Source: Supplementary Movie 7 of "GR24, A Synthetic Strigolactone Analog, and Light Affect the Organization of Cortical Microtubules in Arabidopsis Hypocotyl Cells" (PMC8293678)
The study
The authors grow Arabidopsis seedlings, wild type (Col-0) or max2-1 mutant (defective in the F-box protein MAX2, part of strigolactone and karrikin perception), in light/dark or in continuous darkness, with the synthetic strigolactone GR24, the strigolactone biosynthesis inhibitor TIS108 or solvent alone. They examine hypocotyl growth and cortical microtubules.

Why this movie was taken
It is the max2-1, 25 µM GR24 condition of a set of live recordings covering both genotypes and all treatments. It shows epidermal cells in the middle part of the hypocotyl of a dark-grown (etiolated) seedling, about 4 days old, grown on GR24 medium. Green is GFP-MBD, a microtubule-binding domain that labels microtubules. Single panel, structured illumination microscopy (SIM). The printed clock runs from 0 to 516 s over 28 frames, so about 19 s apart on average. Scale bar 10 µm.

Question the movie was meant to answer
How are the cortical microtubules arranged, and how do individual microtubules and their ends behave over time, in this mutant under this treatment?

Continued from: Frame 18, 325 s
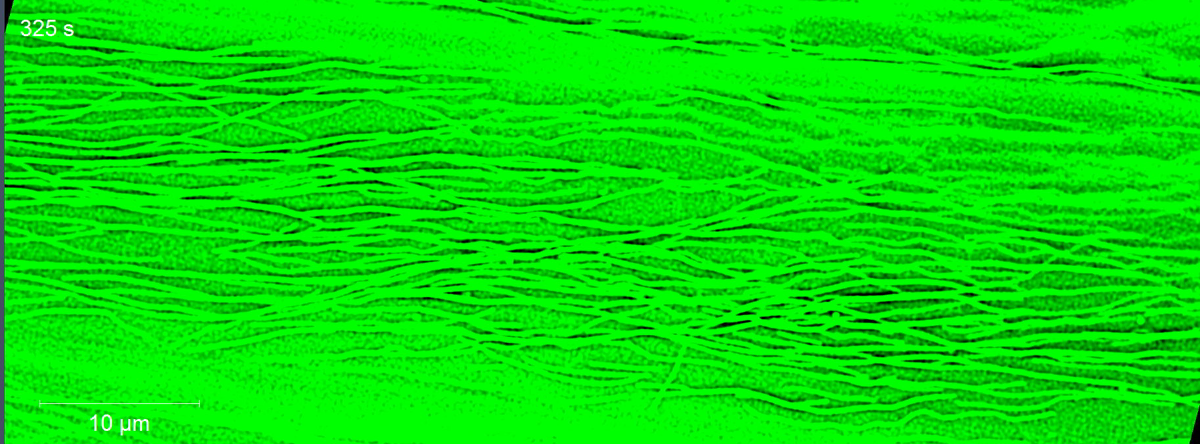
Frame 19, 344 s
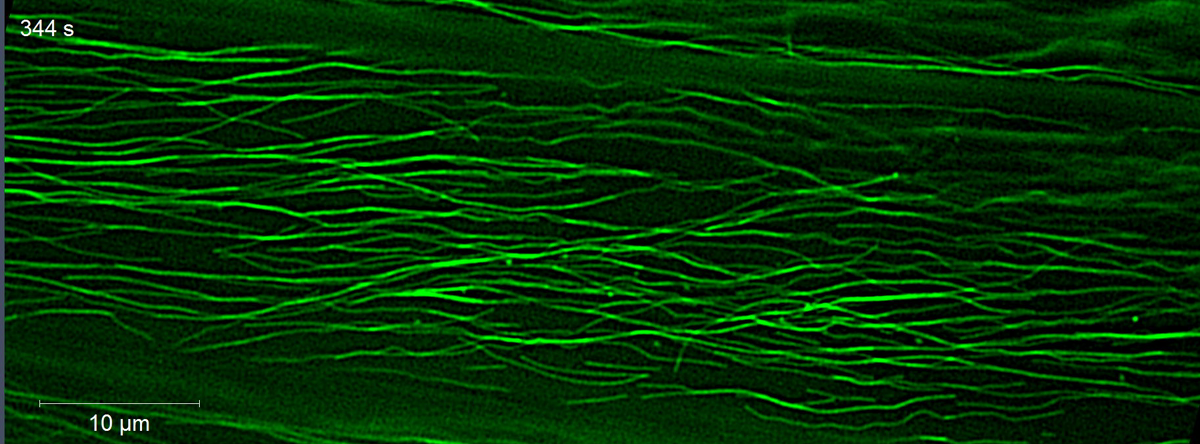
The longitudinal array has come through the interval intact. With the signal back at its earlier level in both cells and the background at once, the brightening was indeed display or exposure scaling, and single microtubules and bundles can again be told apart. Compared with the last clear view 38 s ago, a bright strand below and right of mid-cell has thinned along about 5.5 µm without moving, probably because a bundled partner depolymerised, and another aligned microtubule in the upper mid-cell lost over 3 µm.

Growth and loss still coexist at misaligned ends. Right of mid-cell, a thin oblique microtubule now reaches roughly 1 to 1.5 µm across the gap between longitudinal neighbours, probably new growth and compatible with a plus end. A longer oblique microtubule above it keeps its end in place.

The steep microtubule below and right of mid-cell has shortened: its lower end lies about 2 µm back from where it stood before the saturated view, no longer beyond the longitudinal microtubule it had crossed. Having crossed, it then shrank back, so crossover did not protect it.

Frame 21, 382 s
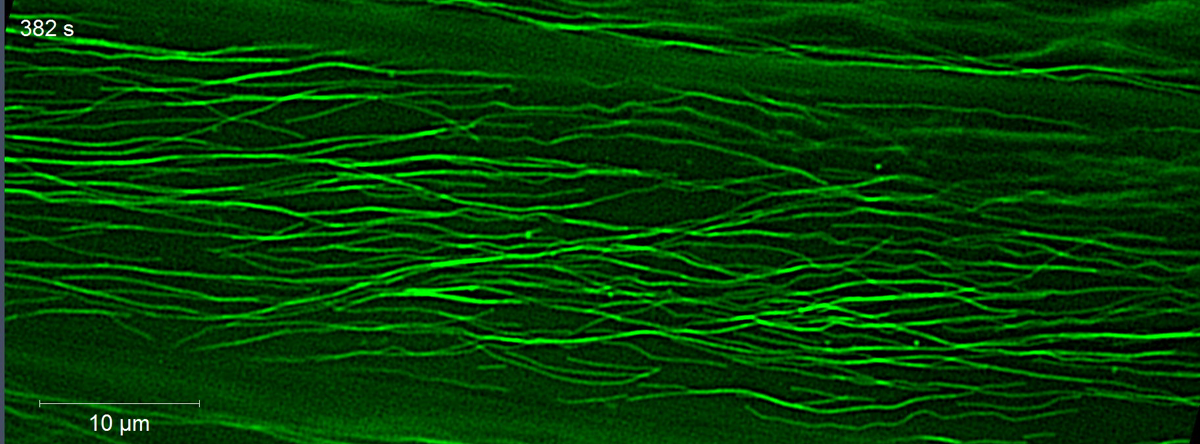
The array has removed its last steep microtubule in this region, while several other ends kept growing slowly. The steep one below and right of mid-cell, already shorter, lost its remaining 2 µm or so within 19 s, probably by continued plus-end shrinkage without rescue. A short steep microtubule in the upper neighbouring cell vanished over the same 19 s while its neighbours stayed sharp, and so did nearly 5 µm of a longitudinal microtubule at the upper left, so loss was again shared with aligned polymer.

The thin oblique microtubule right of mid-cell gained about 1 µm over 38 s. Longitudinal ends near the upper side wall and at the lower right advanced similarly, as did a curved end below mid-cell. These ends move steadily at roughly 1 to 2 µm/min, slow for plus ends (about 7 µm/min in Arabidopsis cotyledon cells, PMC5443160); the cause cannot be assigned to GR24, genotype or GFP-MBD without controls. Slow gain and abrupt loss thus coexist while the longitudinal order holds.

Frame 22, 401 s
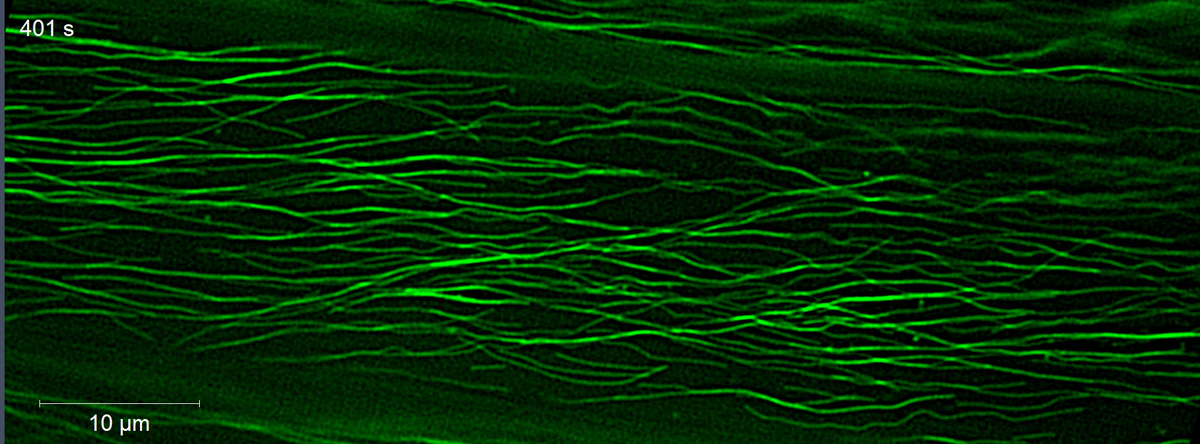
The array again mixes slow growth with sudden loss. In the left part of the central cell, a slightly oblique microtubule linking longitudinal strands lost about 5 µm within 19 s, and above and right of mid-cell a thin one disappeared along roughly 4 µm beside a bundle. Averages of 12 µm/min or more fit catastrophe and plus-end shrinkage. Toward the right, a bright longitudinal strand thinned along some 4 µm without moving, probably because a bundled partner depolymerised.

Growth is slower. Right of mid-cell, the free end of a longitudinal microtubule gained about half a micron, roughly 1.5 µm/min, closing the gap to a bundle that it now meets at around 30°. In other work such shallow encounters favour bundling over catastrophe (PMC4715342), but it is too early to tell whether this end will turn along the bundle, cross it or shrink back.

The thin oblique microtubule below it, which had been extending steadily, made no measurable gain. Contact with the next longitudinal microtubule may obstruct it, although an ordinary pause would look the same. The curved end below mid-cell advanced by roughly half a micron. The main bundles and their crossings keep their positions.

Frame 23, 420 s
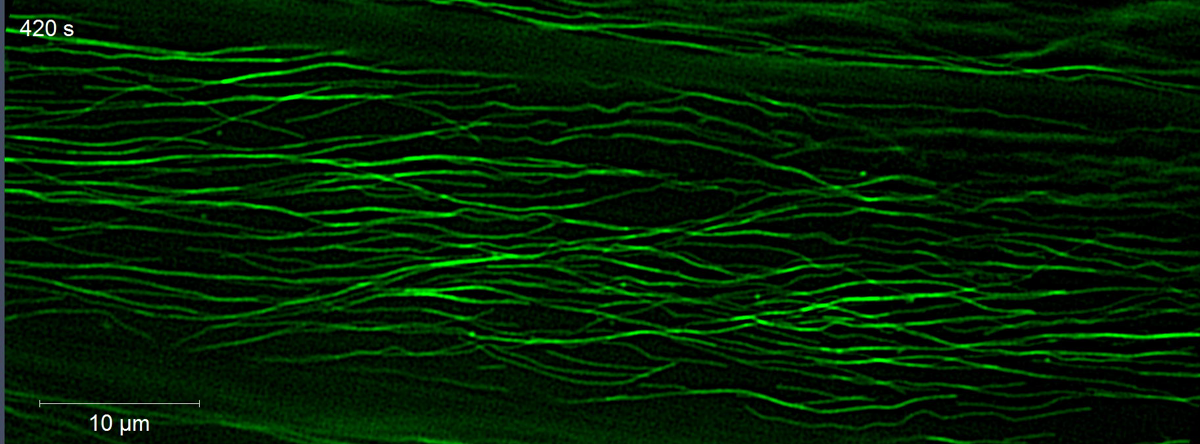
Misaligned polymer is thinning again while most aligned microtubules hold or lengthen slightly. The thin oblique microtubule right of mid-cell, which had grown slowly across the gap between longitudinal neighbours and then paused, lost its whole visible free length, about 3 µm, within 19 s. At 10 µm/min or more, this is probably catastrophe and plus-end shrinkage back to the bundle from which it rose. It had stalled beside a longitudinal microtubule, so the encounter may have triggered the catastrophe, as is common in other Arabidopsis cells (PMC4715342), but the sequence was not resolved. A faint longitudinal microtubule just above it lost about 2.5 µm over the same interval, so removal again does not follow from angle alone.

Growth remains modest. The curved end below mid-cell and a longitudinal end at the lower right each gained about half a micron, near 1.5 to 2 µm/min. Toward the right, one strand's bright stretch became more distinct at its tip, perhaps as a bundled member extended. The longitudinal order persists, with no new long steep microtubule.

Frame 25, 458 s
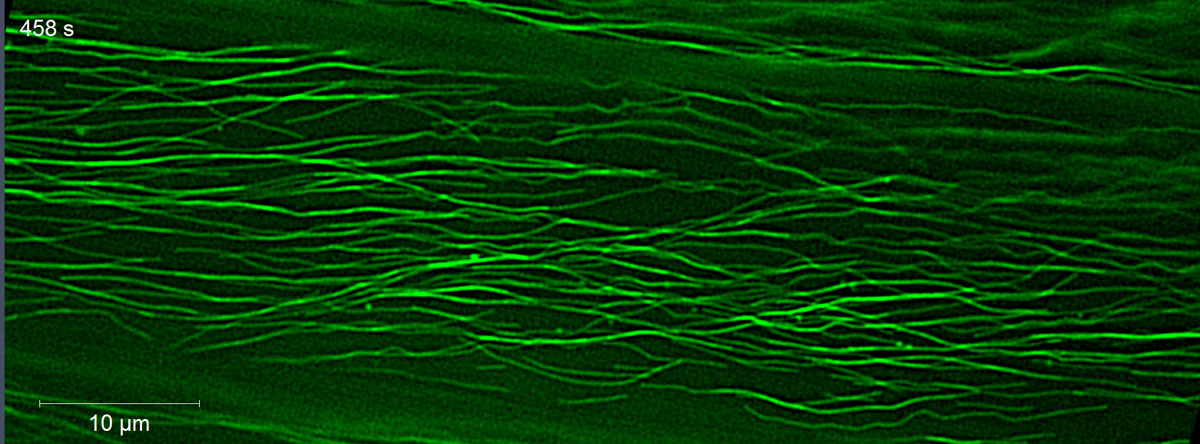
The array is still exchanging members of its aligned bundles, and a few ends keep growing slowly. In the left half of the central cell, a short bright branch that linked two longitudinal strands held for 19 s, then largely disappeared in the next 19 s along roughly 2 to 4 µm, leaving a thinner strand. A bundled partner probably depolymerised.

Near the lower side wall, a longitudinal microtubule whose end had been growing at about 1.5 µm/min had come to overlap a shorter one, making one continuous strand. It then collapsed by about 5 µm within 19 s, leaving the shorter microtubule with its end unchanged. The break left in the strand is therefore probably the loss of one overlapping partner rather than katanin severing.

Toward the right, the bright tip of a strand shortened by about 1 µm and an oblique segment of 1 to 1.5 µm rose from it, shifting sideways as it neared the next strand: new discordant polymer, possibly the same end bending out of the bundle. The longitudinal end at the lower right gained another 1 µm, near 1.5 to 2 µm/min, while one in the upper mid-cell retreated by roughly 1.5 µm. Longitudinal order persists.

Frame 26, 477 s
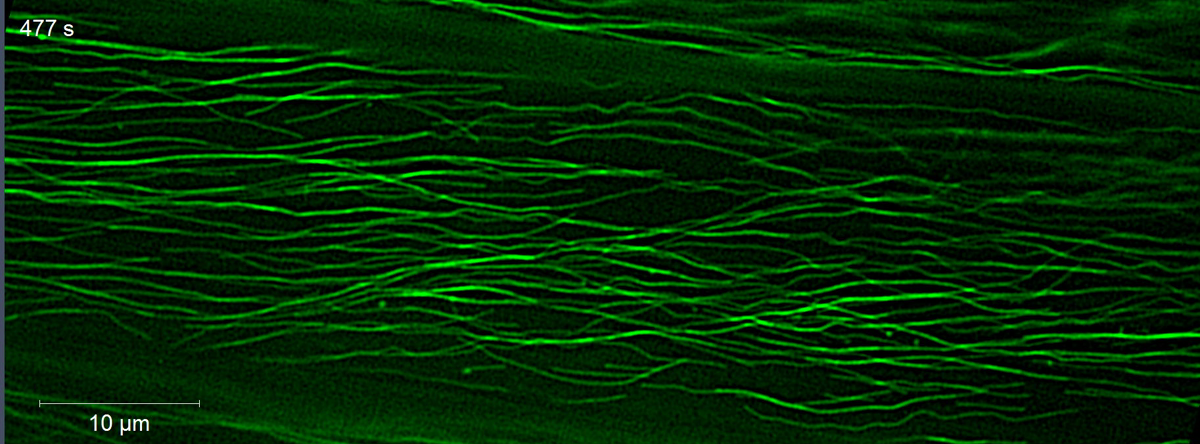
The longitudinal array is losing and renewing microtubules locally without changing its overall direction. The largest loss is at the upper left, where a slightly oblique microtubule that had grown slowly across the array for several minutes collapsed by about 8 µm within 19 s, back toward the bundle it rises from. Over 25 µm/min fits plus-end catastrophe.

At the lower right, a longitudinal strand that was continuous 19 s ago now has a gap of about 2 µm. Two microtubules growing toward each other had overlapped there, making a bright stretch, so the gap is probably the collapse of one of them; katanin severing would look similar, and no cut was captured. Nearby, the lowest strand beside the side wall, which had been growing at about 1.5 µm/min, retreated by nearly 2 µm, about 5 µm/min.

Growth continues among their neighbours. The oblique microtubule that had ended just short of a longitudinal one gained about half a micron and now appears to reach or cross it, while a bright end just below advanced similarly; both average near 2 µm/min. From the brightest bundle, a steep spur of about half a micron has appeared. It could be a newly nucleated microtubule, but it is so short that a passing particle cannot be excluded.

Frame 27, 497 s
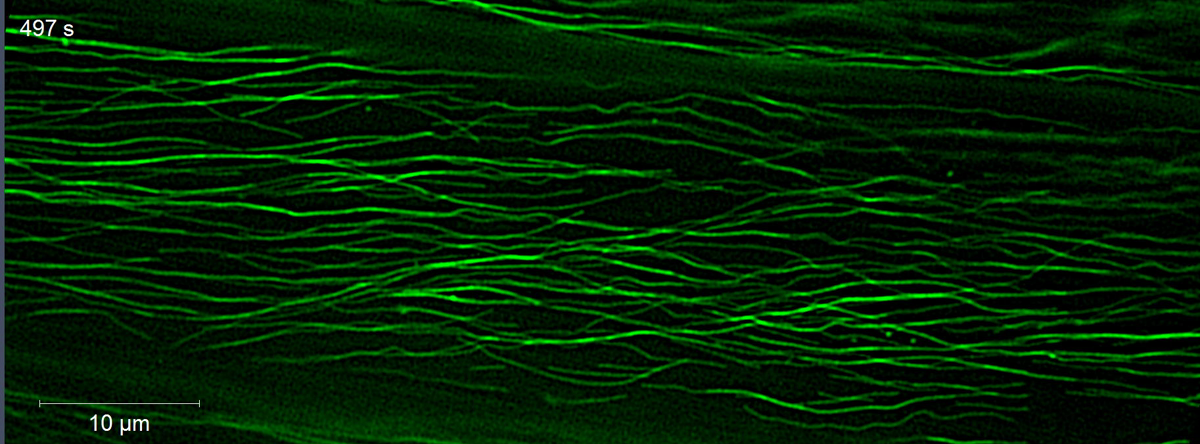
The array has pruned another misaligned microtubule while its main longitudinal strands stayed in place. Toward the right of the central cell, the oblique microtubule linking two longitudinal strands lost the whole visible stretch between them, nearly 3 µm within 19 s. At 8 µm/min or more, this is probably catastrophe and plus-end shrinkage. A parallel oblique one just beside it persists and stays sharp, so defocus is unlikely, and removal again does not follow from angle alone.

Aligned ends lost more. The lowest strand beside the side wall retreated by roughly another 4 µm, about 12 µm/min, faster than in the interval before, so its shrinkage has not been rescued. Near the upper side wall, a longitudinal end lost over 3 µm. At the lower right, the 2 µm gap has neither widened nor closed: both flanking ends have held, as separate stable or paused ends would.

The spur on the brightest bundle is no longer distinct. Because small GFP-MBD-positive particles shift or appear elsewhere in this interval, a passing particle now looks likelier than a nascent branch, though an abortive branch remains possible.

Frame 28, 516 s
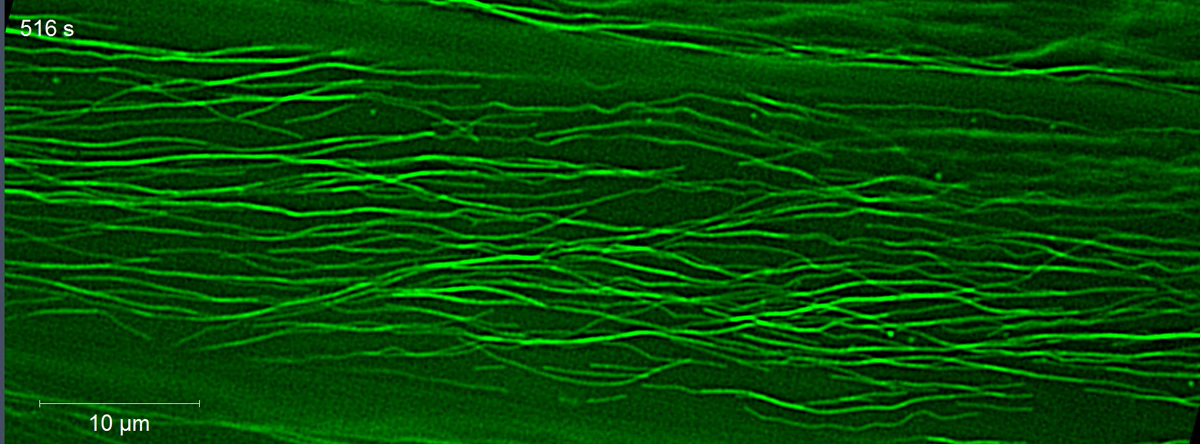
The array ends the recording as it began, mostly longitudinal while its members turn over, and this last interval includes the collapse of two aligned microtubules. At the left of the central cell, a nearly longitudinal microtubule lost its whole visible free stretch, about 6 µm back to a crossing, within 19 s. Nearer the middle, beside the upper side wall, a second lost a similar length, its bright strand shortening as well. About 20 µm/min fits catastrophe and plus-end shrinkage in both. Background and lattice signal rose together, a display change that should have made faint remnants easier to see, so the losses are real.

Other ends grow slowly. A neighbouring end at the first crossing gained about half a micron, and the stump of the upper-left oblique microtubule that had collapsed 38 s ago has lengthened by about 0.7 µm since, as if rescued, although a second end in the same bundle could look alike.

Over the whole recording, fast collapses hit aligned and misaligned microtubules alike, most of the lost polymer being aligned, while tracked ends grew slowly. Order therefore probably rests on many aligned bundles with exchangeable members. Whether GR24 alters this through a MAX2-independent route needs the solvent and wild-type recordings.

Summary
Cortical microtubules in this max2-1 epidermal cell keep a longitudinal order for 516 s (order parameter 0.94–0.95 throughout, 1 being perfectly parallel) while individual members grow, shrink and disappear. The main bundles, including the one running slightly obliquely through mid-cell, are recognisable from start to finish, so the array probably stores its direction in many aligned strands whose members can be exchanged. Bright strands thinned without moving, for example at 286, 344 and 401 s, as if bundled partners had depolymerised.

Discordant microtubules came and went. Oblique and steep ones collapsed at 19–76 s. Two steep spurs arose on longitudinal microtubules at 57 s, grew to about 3 and 4 µm across their neighbours and collapsed by 191 and 229 s. Another end turned out of alignment at 57 s, swung sideways by 115 s, crossed bundles by 153 s and lost its arm by 267 s, soon after the long-lived lower steep one vanished. A last steep one grew, crossed a longitudinal neighbour by 286 s and was gone by 363 s. Yet most lost polymer was aligned, with collapses of 4–7 µm at 19, 38, 210, 286, 458 and 516 s, so loss did not depend on angle alone.

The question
The movie answers this partly. Arrangement is clear: dense, bundled and longitudinal. End behaviour is clear for selected microtubules: several ends followed for 1.5–4 minutes advanced steadily at about 1.5–2 µm/min, then lost 3–8 µm within one or two frames. That one end does both suggests plus-end catastrophe. Collapses near 20 µm/min match plus-end shrinkage reported in Arabidopsis cotyledon cells (18.7 µm/min), whereas the growth is well below the plus-end growth reported there (7.4 µm/min, PMC5443160). A few stretches appeared faster, at 7–9 µm/min. At 19 s spacing, nucleation and rescue are mostly inferred, severing is not seen, GFP-MBD does not mark polarity, and one saturated frame (325 s) hides an interval. Two strand gaps (458, 477 s) are better explained by loss of an overlapping partner. The max2-1 solvent recording also shows slow end growth and abrupt losses of several microns in a mainly longitudinal but looser array, so these features are not evidently GR24 effects. One cell per condition cannot decide more.

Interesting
First, tracked ends grow slowly and steadily but collapse roughly ten times faster. Slow growth could mean limited tubulin, many short pauses or GFP-MBD stabilisation; its presence without GR24 argues against a simple treatment effect. I am sure of the contrast, unsure of the cause. EB1 comets and a second tubulin marker, imaged every 2 s across treatments, would test it.

Second, loss is uneven in time. The first two intervals lost far more aligned polymer than most later ones, a start not seen in the max2-1 solvent recording, and stretches steeper than 30° made up about 1–1.5% of the array until 248 s but below 1% afterwards. Chance, recovery from mounting, illumination or reduced branching could explain this. I am fairly sure of the pattern. Many cells, low-light and delayed-start controls and labelled γ-tubulin complexes would separate these.

Third, the turned microtubule's arm moved sideways by nearly 2 µm around 115 s, later crossed bundles and survived about two more minutes. Swinging of poorly attached ends is known in Arabidopsis (PMC4715342), and weak attachment might let an end escape alignment. The displacement is clear; the link is speculative. Faster imaging with a membrane marker, stopping streaming with an actin inhibitor, would test it.

